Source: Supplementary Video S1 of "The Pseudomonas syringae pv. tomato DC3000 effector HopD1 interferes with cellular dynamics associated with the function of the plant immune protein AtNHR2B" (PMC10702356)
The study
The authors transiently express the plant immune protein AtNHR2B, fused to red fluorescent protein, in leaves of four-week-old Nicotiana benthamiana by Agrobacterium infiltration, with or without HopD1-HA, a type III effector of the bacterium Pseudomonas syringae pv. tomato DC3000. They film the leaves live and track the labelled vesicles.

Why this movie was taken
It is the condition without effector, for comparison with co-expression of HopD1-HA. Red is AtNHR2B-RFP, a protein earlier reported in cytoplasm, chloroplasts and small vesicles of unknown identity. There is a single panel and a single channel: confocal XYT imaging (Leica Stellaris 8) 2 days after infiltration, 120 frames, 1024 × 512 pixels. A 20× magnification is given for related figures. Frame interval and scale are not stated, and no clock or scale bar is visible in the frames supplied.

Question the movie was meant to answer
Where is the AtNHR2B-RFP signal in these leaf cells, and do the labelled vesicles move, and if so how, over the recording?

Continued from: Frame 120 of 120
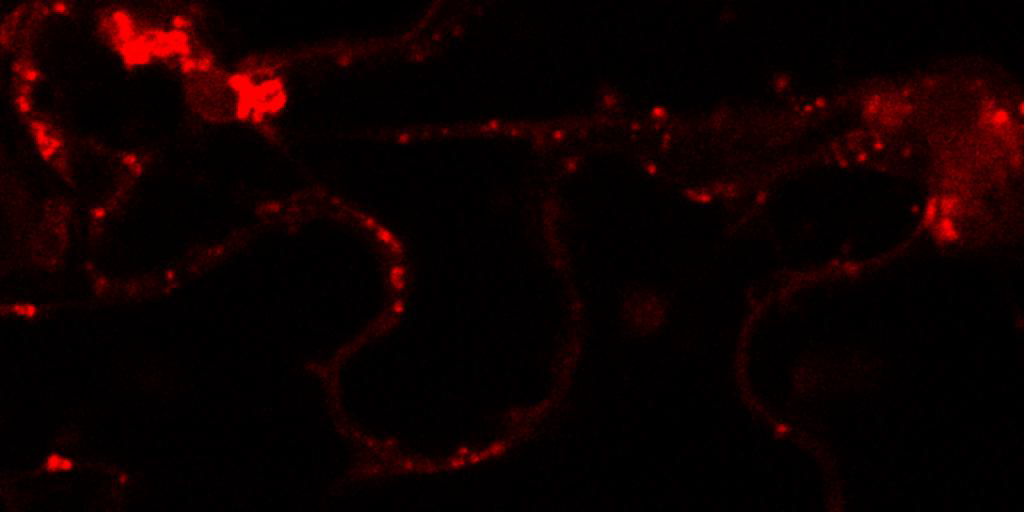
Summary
In these epidermal pavement cells, a large vacuole confines the cytoplasm to thin cortical layers and narrow strands, which serve as routes for AtNHR2B-RFP vesicles. The diffuse, probably cytosolic pool stays in the same places, but the thin sheet above the central node loses about half its signal by 84 while the thick cytoplasm dims far less, so the sheet probably thins or leaves focus. Vesicles alternate between directed runs, pauses and regrouping. From the first frames some run along the upper thin strand; by 16 others stop at junctions, and by 28 traffic in opposing directions is clear. From 48 to 72 vesicles reuse the thin strands, sometimes in convoy. By 84 one crosses a junction without stopping, and another on the lower strand reverses, then sets off forward again by 93. Parked groups on the cortical bands also move again by 93, and vesicles leave the cytoplasm-rich end in a staggered way from 103 to 112. The central node's strand to the faint round body comes and goes, then is lost by 72. The saturated masses keep their positions, but the one beside the cytoplasm-rich end loses about half its brightest area, with a marked drop between 48 and 60. Myosin XI on actin, with loose tethering, probably explains this pattern, but streaming within strands could contribute. Movement continues at frame 120.

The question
The movie answers this partly. AtNHR2B-RFP lies in a diffuse cytoplasmic pool, in many small puncta along cortical bands and strands, and in large bright masses (frame 1 onward). The vacuole interior stays dark. Chloroplast localisation is unproven, because the faint round bodies have no separate marker. The vesicles clearly move: directed runs (from frame 1), opposing traffic (28), repeated strand runs (60–72), a reversal on one strand (78–84), reversible parking (84–93) and continued movement at 120. Movement is intermittent and differs between neighbours, and the leaf drifts over the whole recording by less than one frame-to-frame step of a running vesicle, so drift cannot explain it. Speed, motor and compartment identity remain unknown, since interval, scale and other markers are missing. Movement alone does not prove that the puncta are membrane vesicles, because inert protein inclusions also travel in *N. benthamiana* leaf cells, at speeds like those of Golgi and mitochondria (PMC4591342). This single recording cannot show an effect of HopD1.

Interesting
1. Vesicle clusters open into rosettes or files and regroup (38, 48, 60). Reversible tethering could hold vesicles in reserve. I am confident of the regrouping, less so of tethering, since vesicles could leave focus. Fast z-stacks with single-vesicle tracking would test it.

2. Two thin strands carry opposing traffic at nearly equal pace, and on the lower one a vesicle backs up while another keeps going forward (72, 78–84). The two strands may lie in different cells, as walls are unlabelled, so the reversal within one strand is the stronger evidence against uniform flow. I am confident of the directions, moderately so of mixed actin polarity or motor switching as the cause. Latrunculin B or dominant-negative myosin XI would not separate carriage from streaming, because blocking myosin also slows an inert streaming tracer (PMC4591342). Co-imaging Lifeact and an inert particle in the same strand would: a vesicle moving against the particle is unlikely to be carried by the flow.

3. A saturated mass borders a strand that carries a file of vesicles at 93 and is nearly empty by 120, yet that mass does not shrink meanwhile; the mass beside the cytoplasm-rich end does shrink earlier. Either could be a vesicle store, an overexpression aggregate or merely beside the route; I have low confidence in any of these. Photoconverting each mass would show whether it releases vesicles, while FRAP, lower expression and electron microscopy would test aggregation.

